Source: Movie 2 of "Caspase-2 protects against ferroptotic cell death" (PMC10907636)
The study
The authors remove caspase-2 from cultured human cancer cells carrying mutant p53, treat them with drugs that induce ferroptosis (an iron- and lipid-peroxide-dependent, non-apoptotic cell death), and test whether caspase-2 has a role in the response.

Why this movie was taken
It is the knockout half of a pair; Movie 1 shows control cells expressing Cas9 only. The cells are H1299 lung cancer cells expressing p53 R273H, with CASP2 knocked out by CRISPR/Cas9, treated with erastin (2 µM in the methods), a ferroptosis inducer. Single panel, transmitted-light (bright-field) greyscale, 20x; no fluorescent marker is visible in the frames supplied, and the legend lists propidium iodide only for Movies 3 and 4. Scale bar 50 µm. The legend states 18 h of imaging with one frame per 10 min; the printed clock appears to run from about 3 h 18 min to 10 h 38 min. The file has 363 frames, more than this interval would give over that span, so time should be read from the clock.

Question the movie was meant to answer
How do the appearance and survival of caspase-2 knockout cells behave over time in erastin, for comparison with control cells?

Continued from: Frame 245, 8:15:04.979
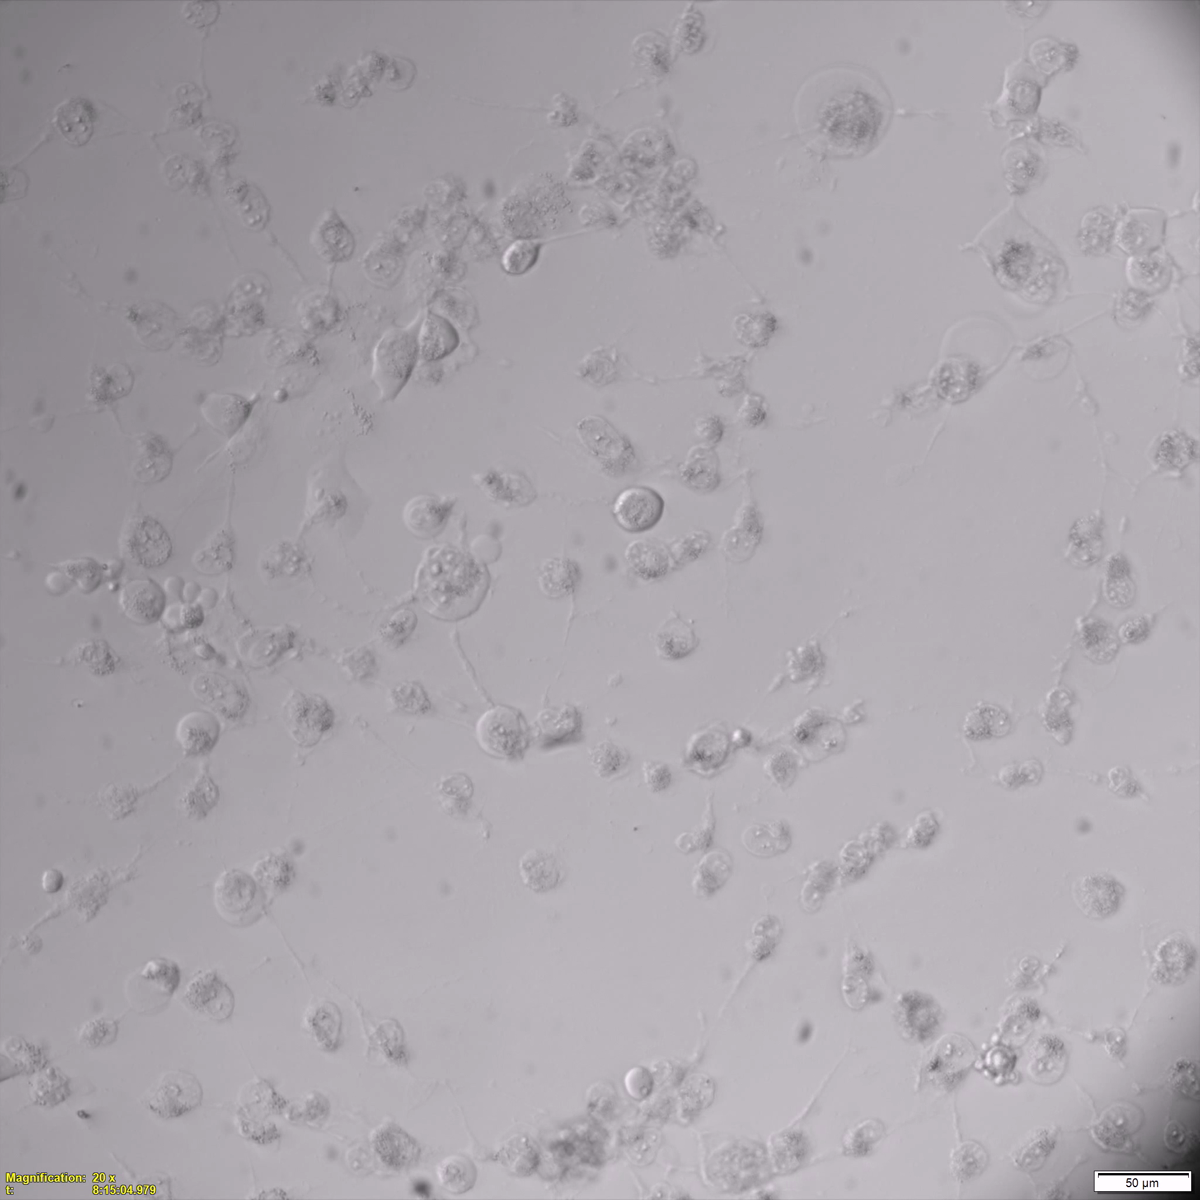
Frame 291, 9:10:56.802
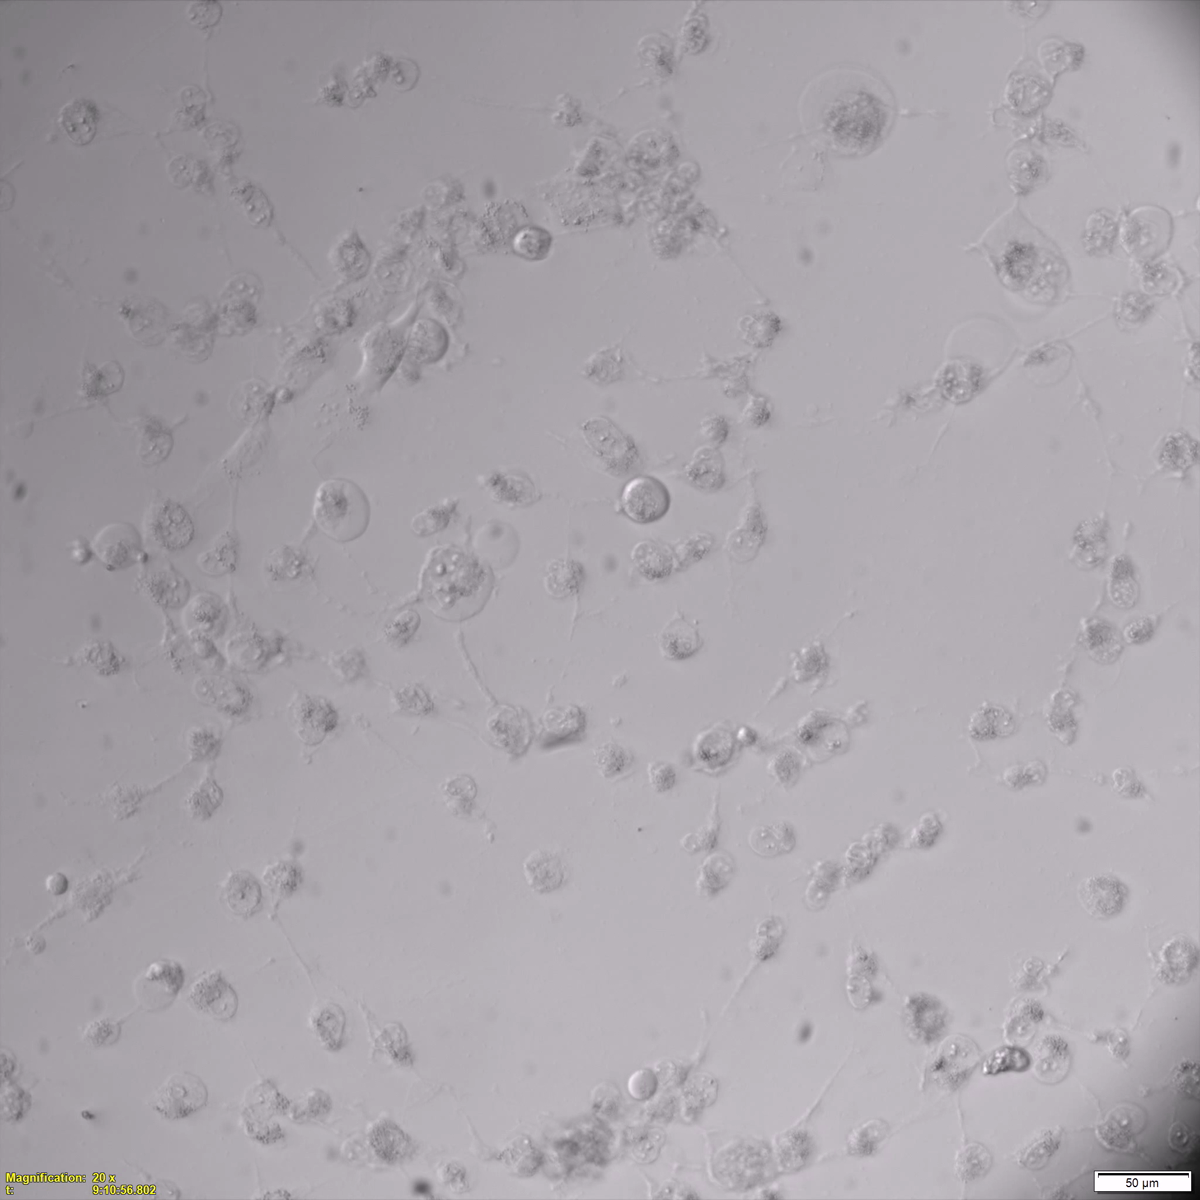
The culture is near the end of its collapse: one of the last flat cells detaches and more intact-looking cells rupture, although a few cells stay attached. Left of centre, the flat cell slowly draws in its edges, then becomes an oval with granules displaced from a clear periphery, probably adhesion loss followed by water entry. The pale tethered teardrop at upper left becomes spherical over most of the interval, then turns granular within minutes. In the larger teardrop pair, one member stays attached and becomes flatter, with granular contents inside an outline that slowly changes shape, while its partner stays smooth and rounds.

Beside the small refractile teardrop, the newcomer that settled earlier has resolved into two flat, granular bodies. They move apart and keep changing their outlines, so they are probably living, respread cells, perhaps sisters.

Blebs have different fates. The left-hand cluster shrinks to granular remnants, whereas the lobed cell nearby becomes one large sphere with small blebs, perhaps as a bleb expands around its body. At lower right, the bleb knot compacts into a dark, refractile body.

The refractile teardrop and central oval round up but hold. The haloed cell is static and pale-rimmed, probably a stable dead ghost. Without caspase-2, few cells look viable.

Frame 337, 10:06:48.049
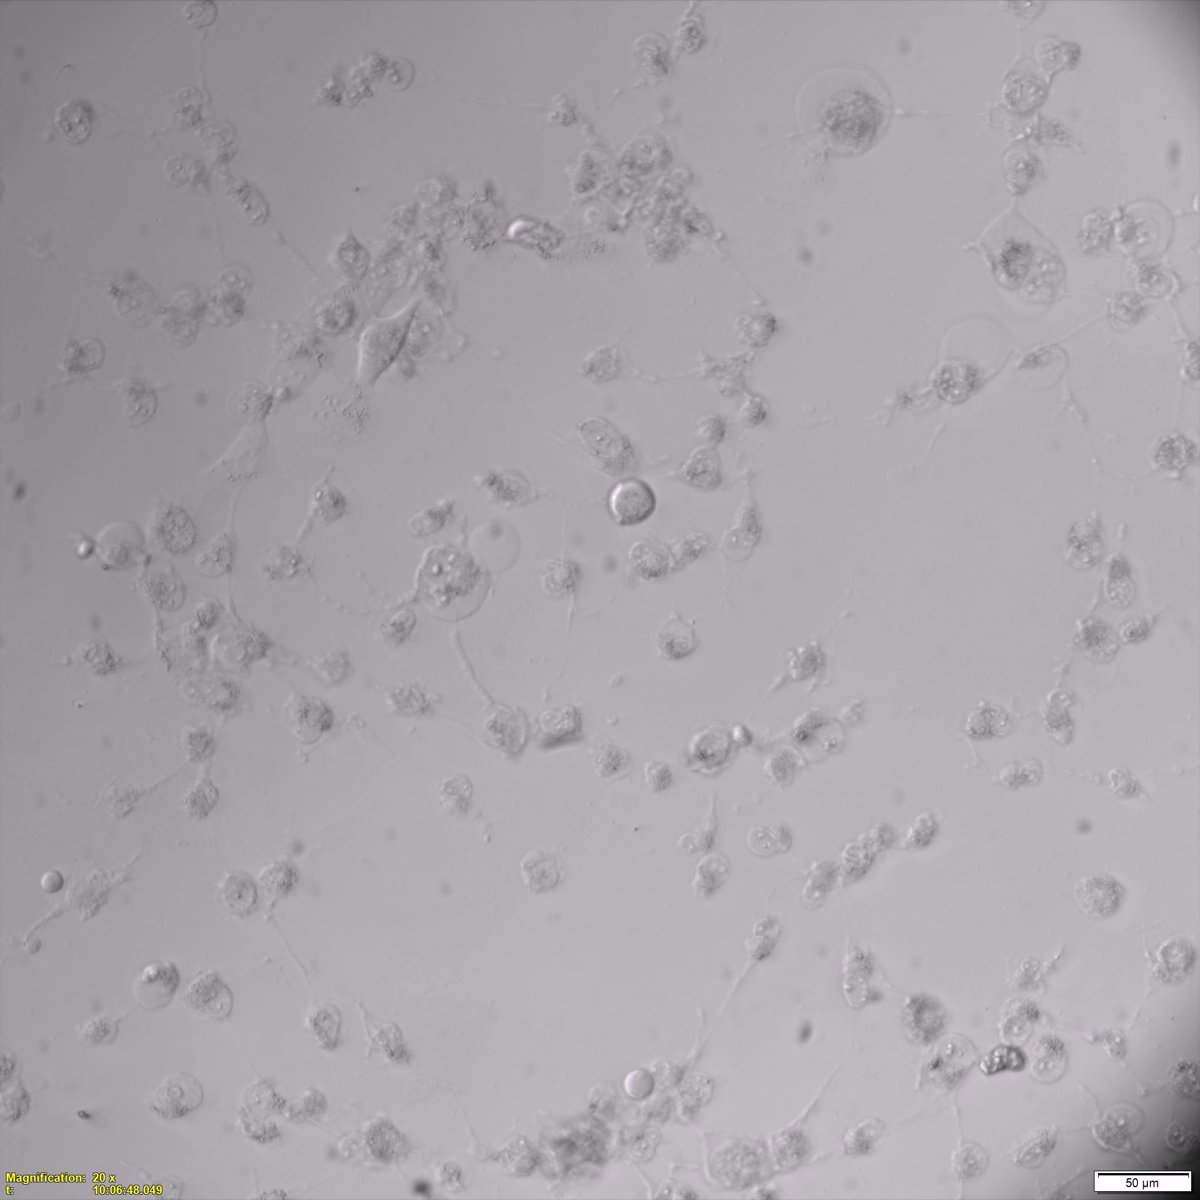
Most of the culture has finished collapsing, but at least four late cells now act like living ones. The small refractile cell near the upper centre goes from round to angular to lemon-shaped, then elongates. The two flat, granular cells beside it keep shifting, and one moves in until it lies alongside and partly under it, whereas established remnants elsewhere hold still. In the larger teardrop pair, the attached member sharpens into a pointed kite. Such reshaping probably needs working actin and a sealed membrane, so rounding or contraction does not always commit a cell to rupture, and granular texture alone does not mean death.

The kite's rounded partner stays smooth for about 20 minutes and then disperses into a granular remnant, so close contact again does not kill the neighbour. The last flat cell to detach loses its clear, probably water-filled periphery even sooner, leaving a small tethered body.

The refractile central cell stays round, with a small bump, while the haloed cell and most remnants are static. Without caspase-2, a few resistant cells remain, perhaps with larger antioxidant reserves.

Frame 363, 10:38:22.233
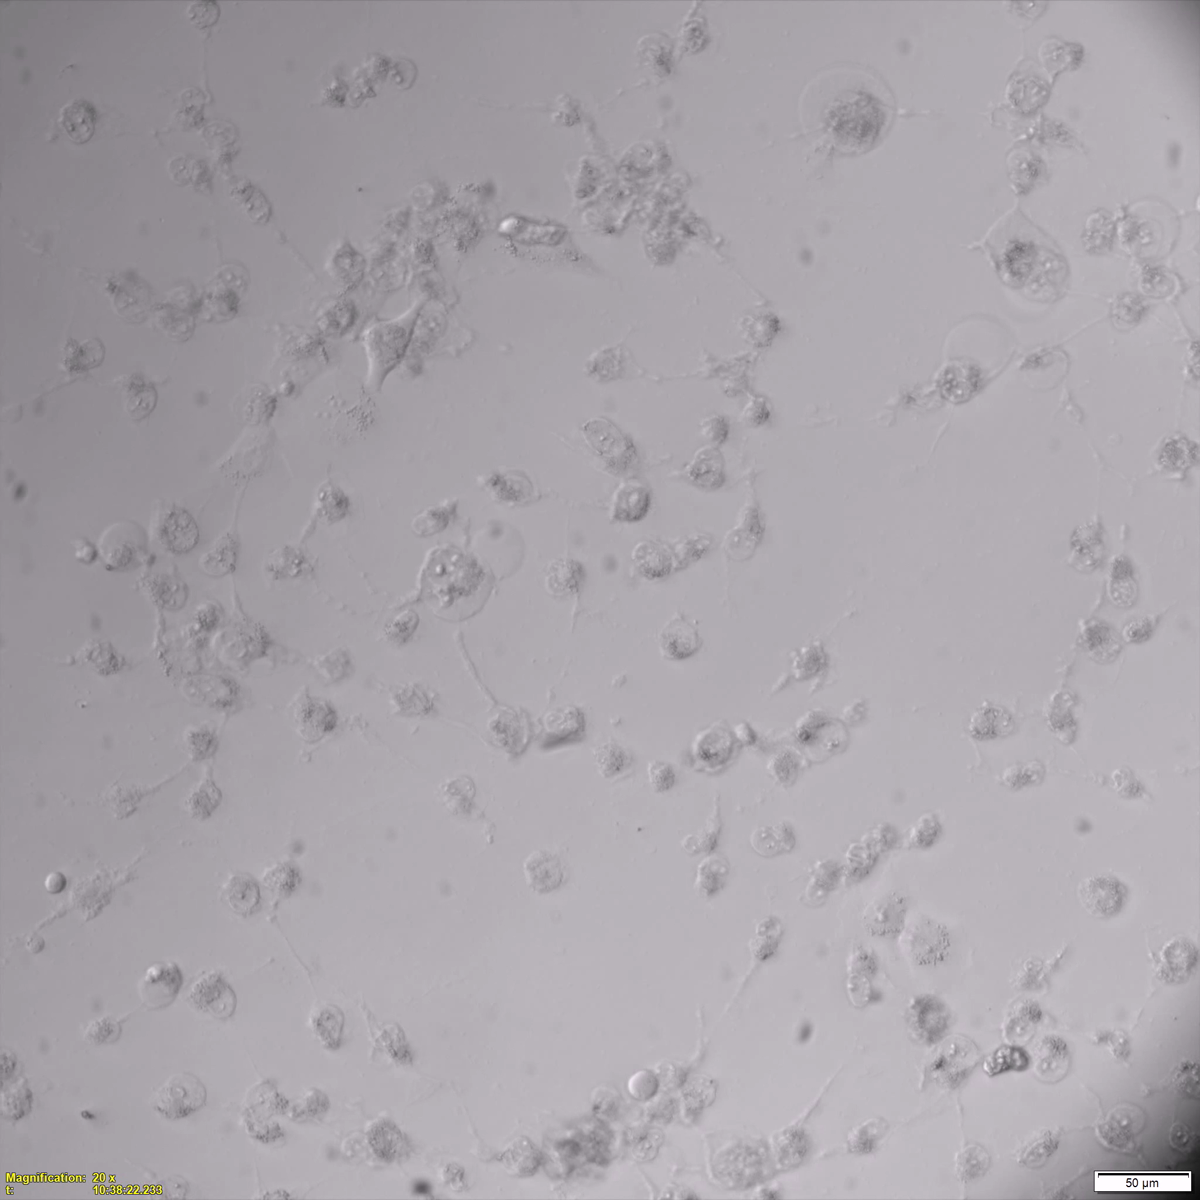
Late survivors are splitting into different fates: one dies by violent blebbing, while several others still remodel as living cells do. The refractile central cell holds its round outline for most of the interval. Then, over about five minutes, it throws out large clear blebs first on one side and then on another, and shrinks into a compact, lumpy, still refractile body. Long persistence therefore did not mean resistance, and this end differs from the usual quiet fading; moving blebs suggest cortex still contracting while membrane lifts from it, and apoptosis-like death cannot be excluded.

A smooth two-lobed body, perhaps a loosely attached sister pair, settles into the lower right. Within about eight minutes its lobes flatten and part, leaving granules around smooth domes with thin skirts that reach outward. This resembles the newcomer that respread near the upper centre, so two daughter cells may be attaching; a flattened rupture is the alternative. Floating cells had evidently not all died.

The small refractile cell stretches further, and the flat cell beneath it extends a thin, pointed process along the substrate. The kite's edges turn concave and its lower end extends as a foot. All three probably retain working actin and adhesions. Without caspase-2, erastin-treated cells still collapse almost completely; whether they do so sooner than controls requires Movie 1.

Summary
These lung cancer cells need imported cystine to make glutathione, which GPX4 uses to detoxify membrane lipid peroxides. Erastin blocks that import, so peroxidation probably builds unseen until membranes fail. At 3:18 the caspase-2-deficient sheet was mostly flat and attached. By 4:03 a patch of neighbours was retracting on thin tethers, and from about 4:15 the first collapsed cells abruptly became granular remnants, probably through rupture.

The usual sequence was retraction, rounding, often swelling with a clear periphery, then loss of the smooth margin within minutes. One isolated sphere widened from about 25 to 32 µm over some 40 minutes, roughly doubling its volume, before it failed within two or three minutes. By 5:00 much of the right side had collapsed while the left sheet stayed attached. At 5:56 that sheet was breaking up, and by 7:45 almost no flat cells remained. Pace varied widely: some cells went from spindle to remnant in about 10 minutes, whereas others stayed round for hours. A few late cells died by vigorous blebbing instead of quiet fading. By 10:38 nearly all were remnants, but at least four cells still looked alive and were reshaping.

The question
The movie answers this partly. It clearly shows how caspase-2-deficient cells look and fare: flat at 3:18, extensively collapsed at 5:00 and 5:56, mostly granular by 7:45, and almost all apparently dead at 10:38. Loss of caspase-2 therefore does not prevent retraction, swelling or apparent rupture.

Movie 1, the Cas9 control, runs over almost the same clock (about 3:30 to 10:38). Its sheet stays mostly flat to the end, with collapse limited to a lower-left patch and a few scattered clusters. In this pair of fields, then, knockout cells die earlier and far more completely, which fits caspase-2 protecting cells from erastin. That is one field each. In Movie 4, another knockout culture with propidium iodide, clear dye uptake is seen at about 12:43 and is widespread by 17:23, so timing varies greatly between runs. Replicates and counts are needed, and the clock's relation to drug addition is unstated. Rounding, a swelling bleb and abrupt breakdown are known in erastin-treated cells elsewhere (PMC8167089), but without a death dye, a lipid-peroxidation probe or a ferrostatin-1 rescue in this movie, neither mechanism nor exact time of death is proven.

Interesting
1. Collapse advanced broadly from the right side into the left sheet (4:03 to 7:45). Ferroptosis can spread through closely apposed membranes in other systems (PMC11947162), but isolated cells also failed here, so local density, tension or drug gradients could explain the pattern. Confidence is moderate for the pattern and low for the cause. Test: map death times against shuffled controls, across cell-free gaps, and with ferrostatin-1 or an iron chelator added midway.

2. Many cells formed a clear periphery before failing. One haloed cell kept its size from 5:00 to 10:38, but its rim slowly lost about two thirds of its contrast by 7:45 and then stayed static. Swelling may precede rupture, while some ballooned bodies leak slowly into stable ghosts. Confidence is moderate. Test: propidium iodide with a cytosolic protein reporter, osmoprotectants, and NINJ1 loss, since NINJ1 drives membrane rupture in ferroptosis elsewhere (PMC10987646).

3. A refractile teardrop at 7:45 later rounded and then stretched, and a kite-shaped cell kept a foot to 10:38. A two-lobed body that drifted in at about 7:52 flattened into two granular cells that were still moving at the end, one with a pointed process; a second such body may have begun the same at about 10:20. Contraction may be reversible, floating cells may reattach, or these cells may have escaped editing. Confidence is fairly high for reshaping and low for resistance. Test: longer tracking, drug washout, CASP2 genotyping, and xCT, GPX4 and FSP1 levels.

